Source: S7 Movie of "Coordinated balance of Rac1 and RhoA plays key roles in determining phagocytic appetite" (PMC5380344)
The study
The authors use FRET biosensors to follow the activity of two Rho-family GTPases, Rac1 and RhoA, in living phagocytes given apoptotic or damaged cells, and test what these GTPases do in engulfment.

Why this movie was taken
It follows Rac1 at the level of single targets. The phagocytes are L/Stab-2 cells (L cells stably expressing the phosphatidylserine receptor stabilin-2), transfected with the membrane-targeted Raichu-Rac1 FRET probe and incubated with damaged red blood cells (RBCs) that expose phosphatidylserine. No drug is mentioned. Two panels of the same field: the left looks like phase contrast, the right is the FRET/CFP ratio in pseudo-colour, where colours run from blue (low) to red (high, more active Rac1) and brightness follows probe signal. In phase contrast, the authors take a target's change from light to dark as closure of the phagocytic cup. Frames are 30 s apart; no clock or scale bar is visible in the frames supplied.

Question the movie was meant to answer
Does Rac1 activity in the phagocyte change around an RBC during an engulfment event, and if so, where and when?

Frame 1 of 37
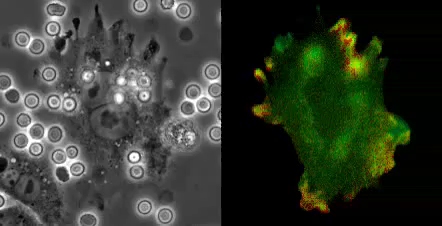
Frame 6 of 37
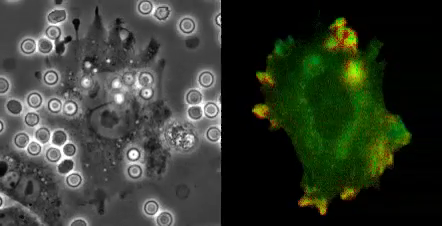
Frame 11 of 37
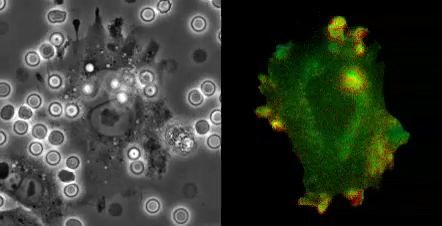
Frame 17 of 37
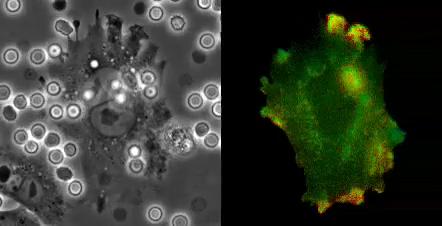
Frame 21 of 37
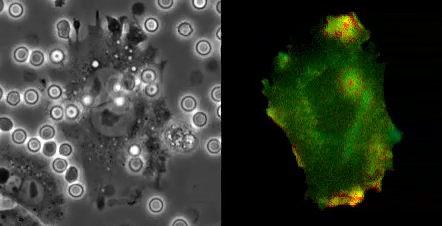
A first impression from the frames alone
A probe-rich but low-ratio spot fades while a phase-bright sphere forms there, apparently by fusion, then slowly shrinks. Seen: at the start the ratio panel shows a second round probe-bright spot in the upper-left body. Its ratio is much lower than that of the target focus, and it overlies an irregular dark patch in phase. Over frames 4-9 a faint grey body there, with smaller bright satellites, becomes one bright sphere roughly two thirds of a red-cell width, while the probe spot fades. The sphere lasts to the end and becomes visibly smaller. Known: macropinosomes are phase-bright, can fuse with one another, and shrink as they lose fluid; Rac1 usually falls as such cups close. Inference: the movie may have caught a just-closed macropinosome or vacuole, carrying probe-rich membrane with little active Rac1. It would then be an internal comparison for the target focus: membrane gathered locally without a high ratio. The notes do not describe it. A floating or overlying body is still possible.

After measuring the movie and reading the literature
Low-Rac1 membrane patch becomes a shrinking bright vesicle
In one cell that is engulfing a red blood cell, a separate membrane-rich patch with no raised Rac1 signal fades over about four minutes while one bright vesicle forms inside it and then shrinks, which looks like ordinary cell drinking (macropinocytosis) beside the engulfment, although uptake of fluid was not tested.

What cannot be tested comes first: there is no fluid tracer, z-stack or raw CFP/FRET, and the event had begun before filming. Sealing, fluid content and an earlier Rac1 peak are therefore inferred.

The event itself is real: one event in one cell. A round, probe-rich spot lies over a phase-dark patch in the upper-left cell body. With the panels registered to 0-2 px, a phase-bright sphere forms inside that patch. Probe at the spot falls from 161 to 89 units by frame 9 and 68 by frame 17, while surrounding cytoplasm and nucleus stay near 60. An automatic detector finds the same spot shrinking from 462 to 32 px over frames 1-9. A faint body grows from 22 to 57 px in area over frames 2-9, then the sphere shrinks from about 7.5 to 5.2 px in diameter, over a movie of about 15 min.

Two parts of the first account need trimming. "Low ratio" holds only beside the engulfment site (0.29 to 0.11 against 0.83 to 0.76); the spot is about like cytoplasm. Fusion is not shown: a satellite touches and disappears, but no volume step follows.

The best reading is macropinocytosis caught late, about 65%. In the same cell, dark patch A at the ruffle base, followed as it moves, falls from ratio 0.61 to 0.12 in frames 6-11 while still phase-dark; patch B does so only until frame 11, after which tracking slides to another ruffle. That is one clean supporting patch of two. Several results go against it: vesicles near those patches were not traced to them, bright puncta did not increase (82 to 78), and a persistent probe-rich spot in the lower right did not go through this sequence. A faint body was present from the start, so an older vacuole uncovered by a thinning ruffle is the main rival. In S8, the only other movie that could test this, no such spot was found.

The paper does not report it: Fig 3B crops it out, Fig 3C covers targets only, and Fig 2 and S1 Fig show no such event. The biology is established: Rac1 rises and must fall for macropinocytic cups to close (PMC4179697; PMC8203412), and macropinosomes shrink by losing ions and water (PMC9630563). What is left is a modest internal comparison in one cell: gathered probe alone did not give a high displayed Rac1 ratio.

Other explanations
1. Pre-existing vacuole swelling or uncovered/brought into focus as the ruffle thins: about 22%. For: faint body in f1-3; start not filmed. Against: it sits inside the fading patch and then shrinks.
2. Small rounded RBC fragment on or in the cell: about 9%. For: nearby RBCs look bright and round. Against: it condenses from a faint grey body in 3-4 min, then shrinks.
3. Floating body or misalignment: about 2%. Against: registration 0-2 px; it stays with the cell body.
4. Spot belongs to the adjacent RBC: about 1%. Against: centres about 20 px apart.
5. Bleaching or display scaling: under 1%. Cytoplasm and nucleus are nearly constant.

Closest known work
Nearest opened: PMC4179697, a review reporting Rac1 activation then deactivation during macropinosome formation by FRET in live macrophages (Yoshida 2009) and that Rac1 switch-off is needed for cup closure (Fujii 2013). Same: Rac1 is low by the time a vesicle forms. Differs: macrophages and growth factor or light, no phagocytic target. Left as new: only that one L/Stab-2 cell shows such an event beside an RBC engulfment.
PMC8203412 (opened): phase-bright macropinosomes form, or premacropinosomes vanish, after Rac1 switch-off; optogenetic.
PMC8236918 (opened): CYRI-A dampens Rac1 at nascent macropinosomes; other cells and marker.
PMC9630563 (opened): macropinosomes shrink by ion and water efflux; immune cells.
PMC3737501 (Fujii 2013): not in the open collection, known only through the review.

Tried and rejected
Panel edge at x=232-234 was about 11 px off; corrected to 221. Whole-field drift was dominated by moving RBCs; a neighbouring cell gives 2-5 px. Nearly fixed regions on patches A and B were replaced by moving ones: A holds, B only to f11. A rise in bright puncta was sought and not found. A fusion volume step was sought and not found. Automatic RBC sizing returned nothing, radial profiles used instead. A repeat in S8 was sought and not found.

